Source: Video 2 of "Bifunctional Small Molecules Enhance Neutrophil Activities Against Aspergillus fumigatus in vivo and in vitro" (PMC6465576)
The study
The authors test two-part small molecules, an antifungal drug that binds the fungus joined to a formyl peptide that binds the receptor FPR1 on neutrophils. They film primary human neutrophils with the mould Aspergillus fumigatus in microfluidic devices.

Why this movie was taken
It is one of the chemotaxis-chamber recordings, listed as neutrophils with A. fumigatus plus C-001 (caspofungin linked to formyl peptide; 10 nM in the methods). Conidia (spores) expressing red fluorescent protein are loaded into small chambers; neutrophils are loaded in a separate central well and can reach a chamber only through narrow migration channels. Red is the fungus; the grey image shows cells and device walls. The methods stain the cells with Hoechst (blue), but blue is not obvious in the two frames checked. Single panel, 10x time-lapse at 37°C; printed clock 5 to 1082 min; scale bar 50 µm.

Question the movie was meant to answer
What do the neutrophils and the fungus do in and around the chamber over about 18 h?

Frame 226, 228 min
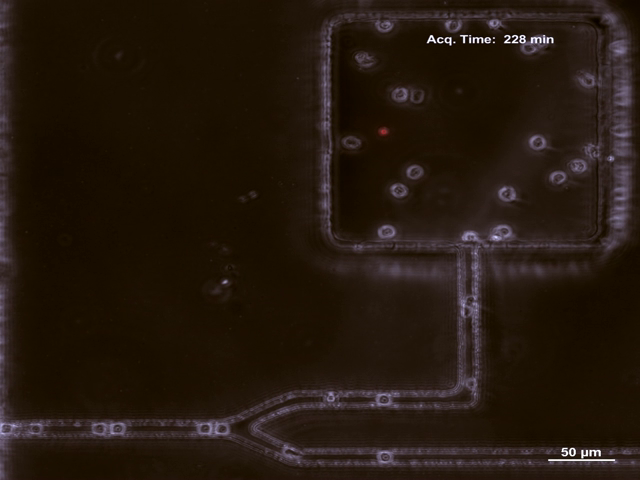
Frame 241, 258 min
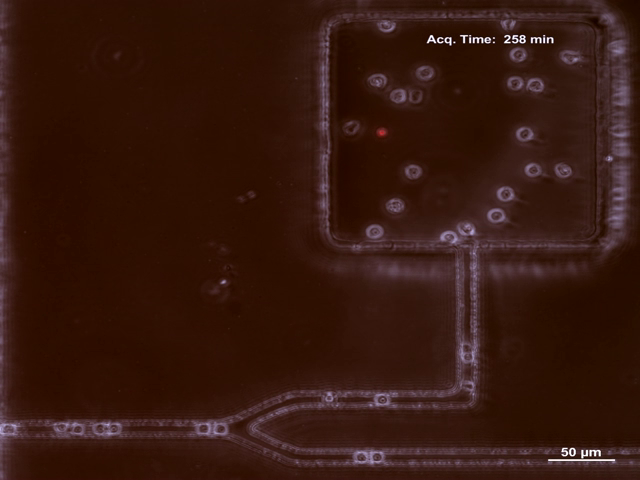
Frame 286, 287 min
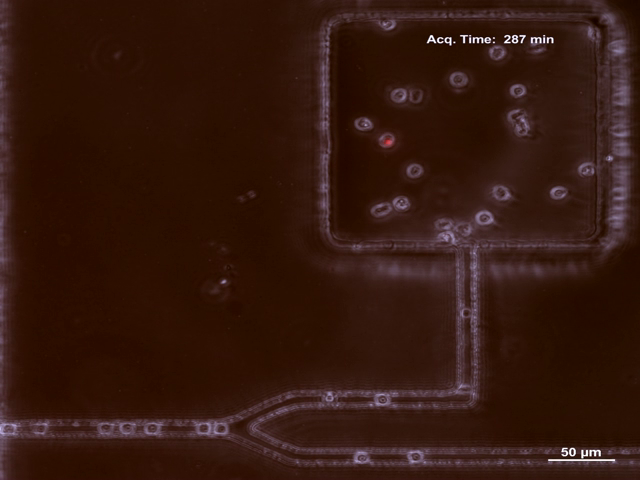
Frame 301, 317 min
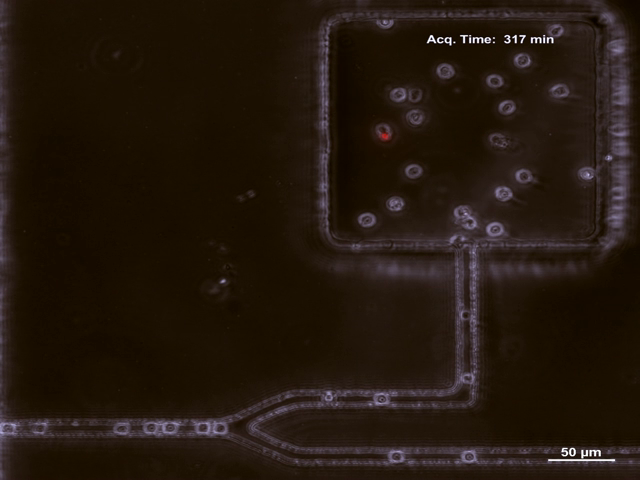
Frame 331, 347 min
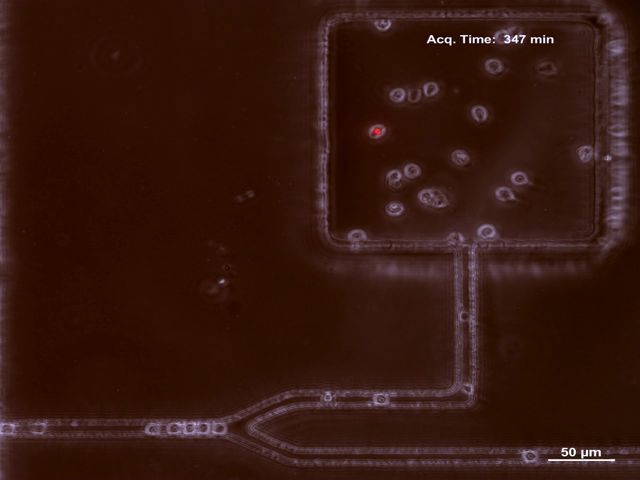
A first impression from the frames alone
The conidium leaves dormancy inside its carrier: RFP rises for hours, then even swelling, then a germ tube. Seen: RFP begins rising while the conidium is free (to 228 min), keeps rising after recapture, the body widens from about 440 min, elongates by 677 min and has a distinct germ tube by about 722 min. Known: neutrophils are expected to suppress conidial germination, and this fungus often germinates within roughly 6 to 10 h at 37°C in rich medium. Inference: capture slowed or failed to stop a programme already started before recapture. The order of reporter rise, swelling and polarisation could make RFP an early single-cell predictor of escape.

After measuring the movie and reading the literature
Mould spore germinates despite neutrophil capture
One red-labelled Aspergillus spore grew about eight times brighter over ten hours, while held by a neutrophil, released and taken up again, and then sprouted; the claimed even swelling beforehand cannot be told apart from image saturation.

Two tests limit this finding. First, the even swelling did not survive a control: unsaturated early images, simply brightened and clipped to the late level, look as wide (8.1-8.5 by 6.5-7.0 px) as the late conidium (7.9 by 6.5 px). Second, the predictor idea cannot be tested, because no red conidium was followed to a proven failure to germinate.

What is seen, in 1 of 1 red-bright conidium, is this. The spore is carried by one neutrophil, is free from about 153 to 258 min, is enclosed again, and eventually sprouts. Its red signal rises about 8-fold, from about 1,840 units at 35 min to about 15,000-15,500 at 630-677 min. This is not a lamp or display effect: a stationary neutrophil stays flat, grey brightness falls, and there is no step when the red background switches. The rise begins before the free interval. It is not slower after recapture: 0.19±0.02 per hour free, 0.25±0.01 held. Elongation appears at 632-677 min and a clear tube by 707-722 min.

Whether real swelling followed or accompanied the RFP rise is unknown. By eye, the free spore already shows a ring with a dark centre at 243-258 min, so early swelling may have been missed.

In untreated Video_1, two neutrophil-associated conidia germinated. One was about seven times dimmer than the main conidium and rose only about 1.3-fold in the 4.5 h before its tube. Its slope (0.071±0.026/h) is nevertheless similar to that of the main conidium just before its own tube (0.082±0.010/h). It therefore speaks against a brightness rule, not against a slope rule. Nearly colourless hyphae in the same chamber also speak against brightness. The other three movies cannot test the point.

The best explanation is ordinary germination: a viable spore resumes protein synthesis and later polarises. That cause is inferred. The source paper gives the population counterpart, 13.2% germination with neutrophils plus C-001 and maintained fluorescence in phagocytosed spores. Figure 2 and Figure S4 show whole chambers only. Late germination may reflect capture or natural asynchrony, which spans hours. Germination out of phagocytes is known, for instance from macrophages.

What is left as new is one trace in which fungal reporter production continues through release and recapture. It has no depth information, no viability marker and an uncertain treatment label.

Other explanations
1. Lamp, display gain or focus drift causes the RFP rise. For: red background switches between about 24 and 40. Against: controls in a check, and a real hypha follows. Under 5% as main cause.

2. Apparent swelling is saturation and blur. For: early images scaled and clipped reproduce the late width. Against: in phase the body looks larger by eye, and biology expects swelling. About 60% that the measured widening is mainly optical; true swelling probably occurred at some time, untimed.

3. Capture slowed germination. For: tube at about 11-12 h, against 80.7% germinated within 6 h without neutrophils in the paper. Against: no RFP slowdown at recapture; swelling onset naturally spreads over about 1-10 h in minimal medium. Cannot tell, about 40%.

4. Conidium attached outside the carrier. For: 2D only. Against: the phase ring surrounds the red body and moves with it. About 20%.

5. RFP slope predicts escape. Not testable here: no red conidium was followed to a proven failure to germinate. In Video_1, B rose slowly (0.071±0.026/h) in the 4.5 h up to its tube, similar to the main conidium in its last 4.3 h (0.082±0.010/h), though lower than the main conidium over the same clock window (0.137±0.009/h). So B does not refute a slope rule. Absolute brightness is a poor guide: B was about 7 times dimmer and germinated, and nearly colourless hyphae grew (99th percentile red excess 3-4 against 33-41; display scaling may differ between movies). About 10% as a useful predictor.

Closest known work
Nearest: PMC6465576 (opened, source): residual germination with neutrophils plus C-001 and maintained RFP in phagocytosed spores; left as new is only one continuous trace in which RFP keeps rising through release and recapture.
PMC5508861 (opened in passages): human neutrophils filmed 6 h with constitutive-dsRed conidia, germination and its inhibition scored; no intensity time course seen in passages read.
PMC7825634 (opened in passages): swelling then tube, asynchronous, swelling onset about 1-10 h; no neutrophils.
PMC6728357 (opened in passages): phagocytosed conidia germinate out of zebrafish macrophages; different phagocyte.
PMC6091969 (opened in passages): fluorescent live/dead spores in zebrafish; no matching trace found.
PMC13688402, PMC11383172 (opened in passages): human neutrophils and germination block or killing; no matching trace found.
PMC9100814 (opened in passages): neutrophils suppress germination; population assay.
PMC9363317 (abstract opening only): germination heterogeneity in other aspergilli.

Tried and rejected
Even swelling from red width: rejected as unproven after the scale-and-clip test. My earlier statement that Video_1 conidium B contradicts a slope predictor: withdrawn, because its slope just before the tube resembles the main conidium's. Lamp and display artefacts for the RFP rise: tested and rejected. Carrier ring radius: not used, since the measure failed on the stationary control cell. A second stationary cell: rejected as control, late values contaminated by the nearby hypha. C's track jumped before 377 min and is used only afterwards. Video_3 red: none above the grey image. Treatment label rests on file order.

